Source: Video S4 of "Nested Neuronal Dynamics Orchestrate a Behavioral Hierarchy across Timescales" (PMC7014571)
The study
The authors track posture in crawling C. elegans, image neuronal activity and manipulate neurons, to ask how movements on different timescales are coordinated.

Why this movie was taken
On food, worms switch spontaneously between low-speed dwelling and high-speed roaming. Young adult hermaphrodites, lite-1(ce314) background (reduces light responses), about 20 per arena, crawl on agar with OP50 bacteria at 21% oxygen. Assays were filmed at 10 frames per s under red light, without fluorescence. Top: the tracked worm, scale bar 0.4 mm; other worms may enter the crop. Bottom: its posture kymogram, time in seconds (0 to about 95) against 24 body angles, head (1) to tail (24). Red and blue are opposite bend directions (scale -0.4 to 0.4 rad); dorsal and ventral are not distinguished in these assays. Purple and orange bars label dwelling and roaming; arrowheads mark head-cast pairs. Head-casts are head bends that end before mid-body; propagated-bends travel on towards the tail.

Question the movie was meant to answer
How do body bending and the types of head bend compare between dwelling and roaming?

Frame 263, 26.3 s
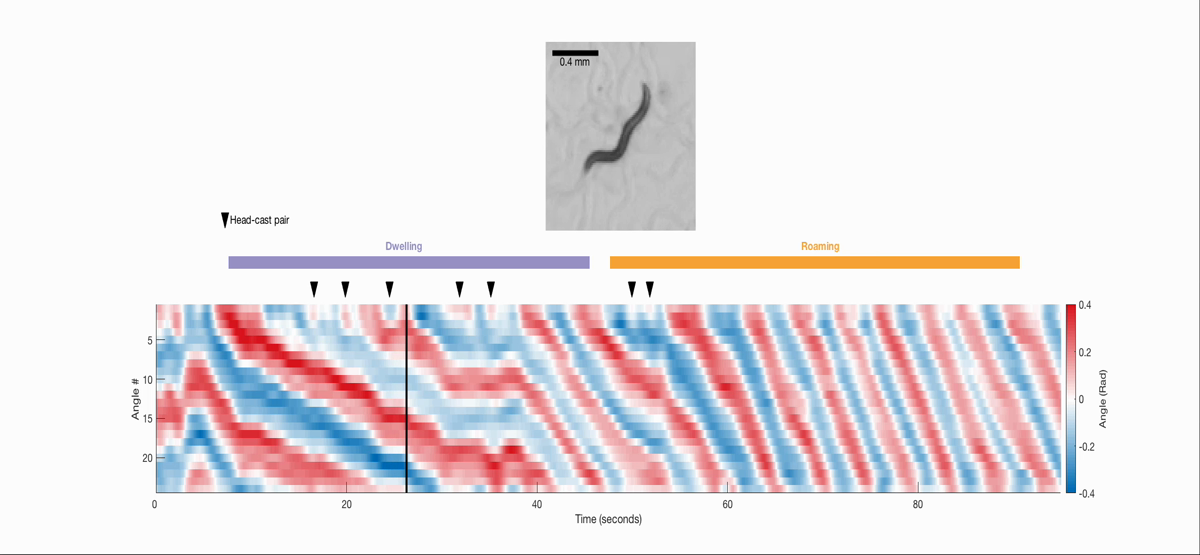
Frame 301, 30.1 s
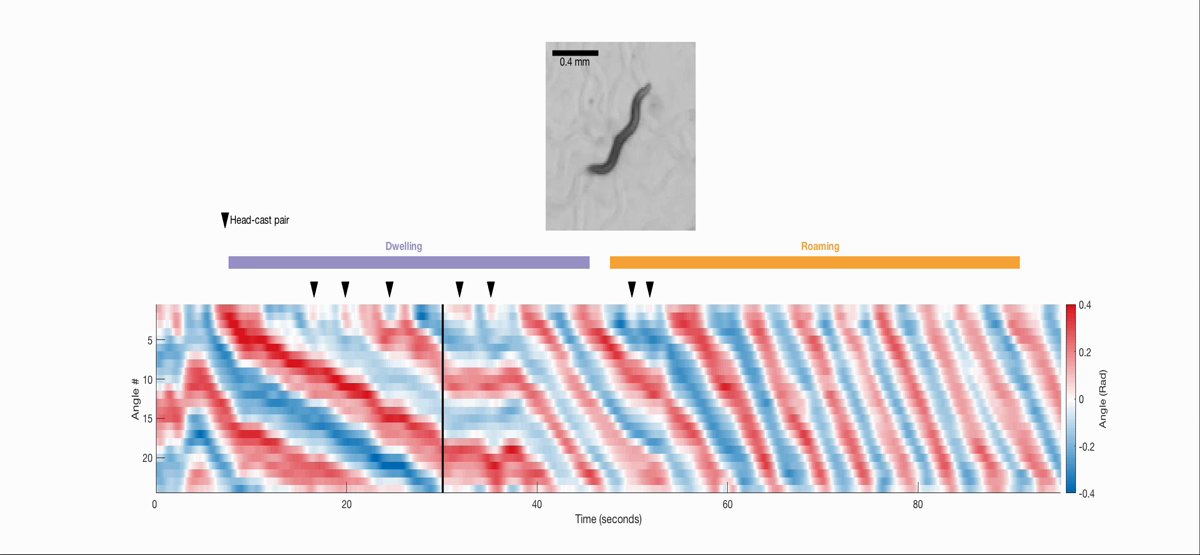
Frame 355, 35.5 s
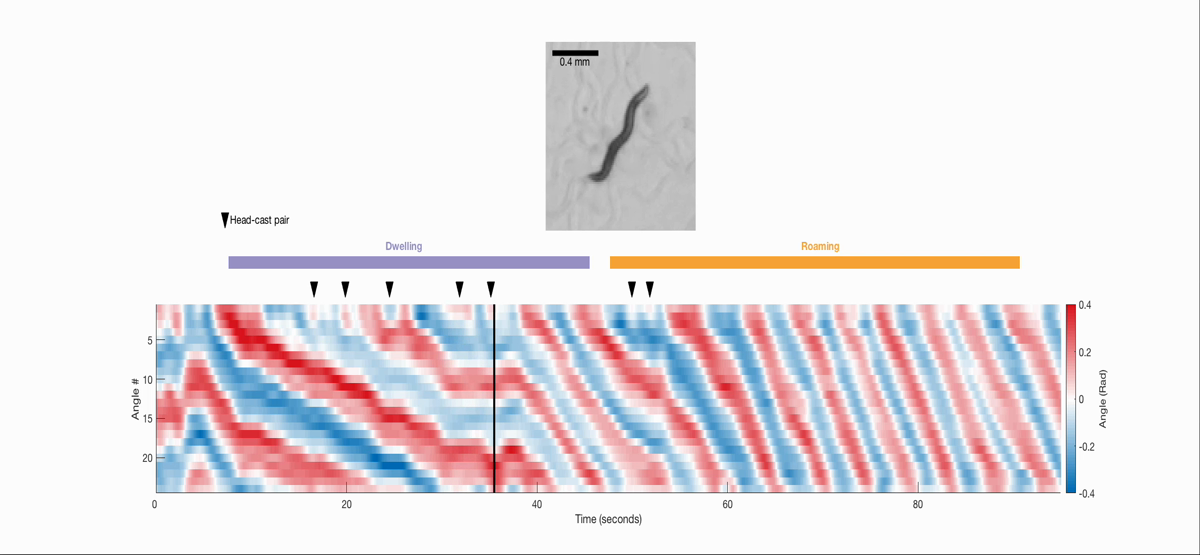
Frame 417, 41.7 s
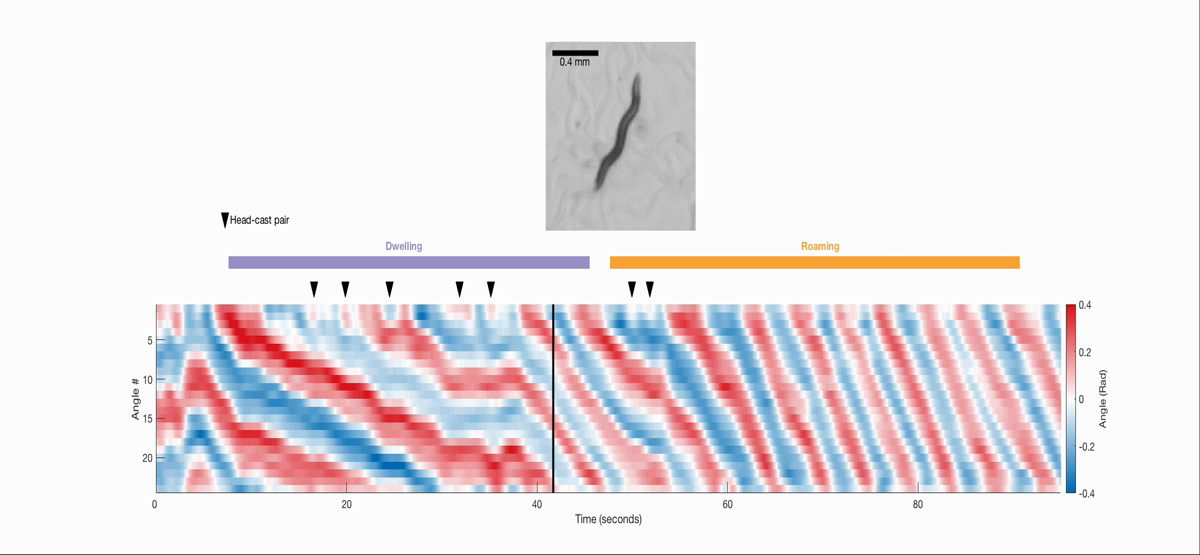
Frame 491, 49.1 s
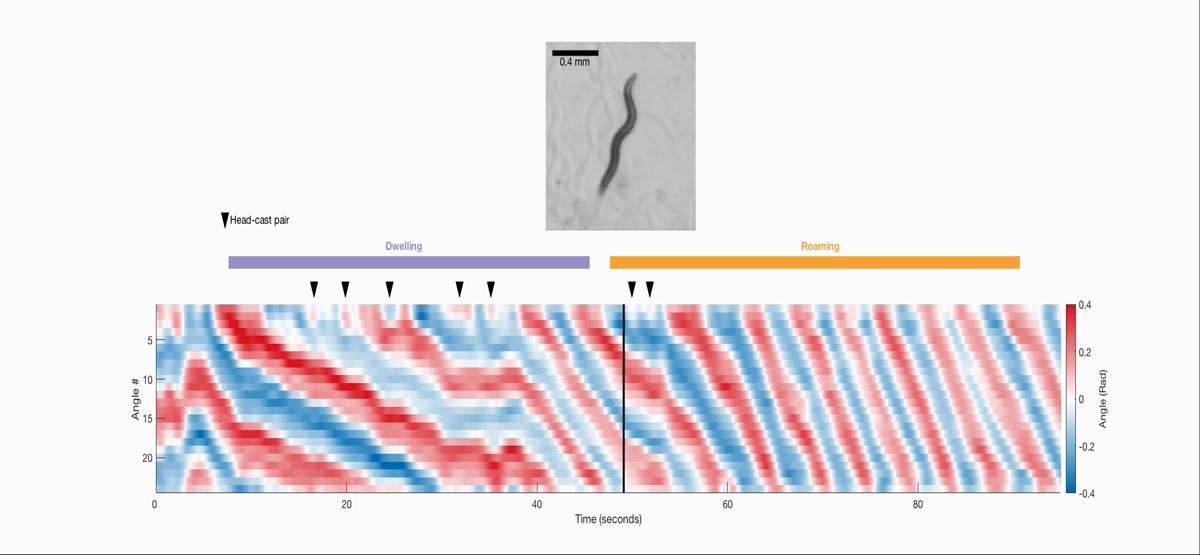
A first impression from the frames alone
The tail makes its own bending movements while the mid-body stands still and the head casts. Seen: in the posture record at about 34-38 s, the tail bend deepens and shifts headward in two closely spaced humps. The mid-body bands near angles 10-15 stay almost flat, apart from a shift of about one angle at 36-38 s. The first hump falls close to the fifth head-cast mark. The worm therefore seems to move both ends around a nearly fixed trunk. The background describes head-casts but nothing like a tail-cast. Known from other work: A-type motor neurons drive backward waves and can generate rhythm. Inference: the humps may be aborted backward waves that start in the posterior body and fail to spread forward, mirroring head bends that fail to spread back. Dwelling could then be weakened coupling along the whole trunk, not only a block behind the head. Local tail movement during defecation or loss of grip could also explain it.

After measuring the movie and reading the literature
Tail twitch during dwelling: possibly just defecation
Once in one nearly still feeding worm, a tail bend slid out towards the tip and back and the tail seemed to shorten briefly, a sequence that fits the known defecation routine better than a new kind of "tail-cast", although defecation itself could not be seen.

The first reader saw the tail of a nearly stationary worm moving by itself while the head cast, and suggested aborted backward waves: a tail counterpart of the head-cast. The movement is real but was seen once, in one worm. Registered to the food lawn, raw images show the tail limb drawn in at about 35-36.2 s and extended again by 36.6-37.7 s. Tail angles change almost three times faster than mid-body angles at 34-38.3 s, the largest mismatch in the movie.

The description needs correcting. The tail bend first moves tailward (centroid angle 20.1 to 21.8), not headward, then returns to 20.0 with a sharper bend, then moves tailward as crawling resumes. One bend slides out and back. The mid-body is quiet, not fixed.

The tail-cast reading is not supported. A tail excursion accompanies only 1 of 7 head-cast marks here and 0 of 8 in Video S3, where a worm off food also stalls. One out-and-back movement is not a rhythm. Neurons and muscles are untested.

I favour a defecation cycle, at about 0.6. The tail tip retracts, the posterior bend deepens, the anterior gut region then appears about 5% shorter, and forward bends start at about 38.4 s. Nagy and colleagues found that the posterior contraction relaxes unevenly into a posterior body-bend, often with a short retreat, before forward movement (PMC4657007).

Several results count against certainty. Expulsion is not visible. The 2% length dip is one of five that size in the movie and is smaller than the published 4-6%. The tip's re-extension appears at one grey threshold but not at a looser one. Posterior bending already increases in the first hump, where Nagy and colleagues report relaxation. Shortening explains only 0.34 of the 1.7-angle shift, so the bend truly moves and a brief body adjustment or failed reversal without defecation remains plausible (0.25). The tail/mid ratio is not specific either: Video S2 reaches 2.56. A weaker peak at 89.9 s, 55 s later, fits a 50-60 s cycle, but contractions there were not confirmed.

The source paper plots this kymogram in Figure 8L with the humps unlabelled. Figures 1, S1 and S8 score only bends starting at the head, or speed, and show no tail measure; no passage searched mentions defecation. Nothing new is left beyond one example: a local tail event can appear in posture records of feeding worms, and scoring the defecation cycle alongside would settle its cause.

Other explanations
1. Brief forward-then-backward adjustment or failed reversal without defecation (about 0.25). For: the bend moves out and back by about 7 px, more than length change explains; small headward shift at angles 9-11. Against: tail-tip retraction and anterior shortening are unexplained, though both are imperfect measurements. Overlaps with the defecation-linked retreat.
2. Independent tail oscillation or 'tail-cast' (about 0.08). For: real bend displacement with a quiet trunk. Against: 1 event; tail excursions at only 1 of 7 head-cast marks here and 0 of 8 in Video S3; out-and-back once is not a rhythm.
3. Skeleton or tail-tip error as the sole cause (about 0.07). For: tip position depends on grey threshold. Against: raw images change.
4. Stage motion: background wander only about 0.6 px; rejected.

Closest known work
PMC4657007 (opened, passages; its figures not viewed): Nagy et al. 2015, posture and length over thousands of defecation cycles, mainly L4, no difference noted where young-adult data were good. Same: posterior bend as posterior contraction relaxes, possible retreat, anterior contraction, forward movement. Differs: averages over regions, not a 24-angle kymogram; here posterior bending already rises in the first hump. Left as new: nothing beyond one example in a published kymogram.
PMC7347390 (opened, passages): defecation detected from body length in roaming and dwelling; some transitions between dwelling sub-modes preceded by defecation and followed by higher speed.
PMC12507281 (opened, passages): reversals coupled to defecation under nicotine.
PMC5780042 (abstract only): several parts of the forward circuit can generate rhythm independently under perturbation.

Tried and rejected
End-shortening as the source of the kymogram pattern: predicts +0.34 angle against +1.7 seen, rejected. Whole-body length as a defecation detector: 5 dips beyond 2% in the movie, at about 5, 36, 61, 93.5 and 94.5 s, not specific. First gut tracker double-counted shifts; corrected version recovers a synthetic shift but slips at 36.0 s for the 80 px landmark. Fixed-frame gut trackers slip between bands (correlations to 0.39-0.44); posterior-segment strain from them flips sign at 35.6 s, so is not used. Opposite trunk and tail motion depends on the template and is not claimed. Second defecation at about 90 s not confirmed. Tail/mid ratio is not specific: up to 2.56 in Video S2. Searches found no directly matching tail-cast report.

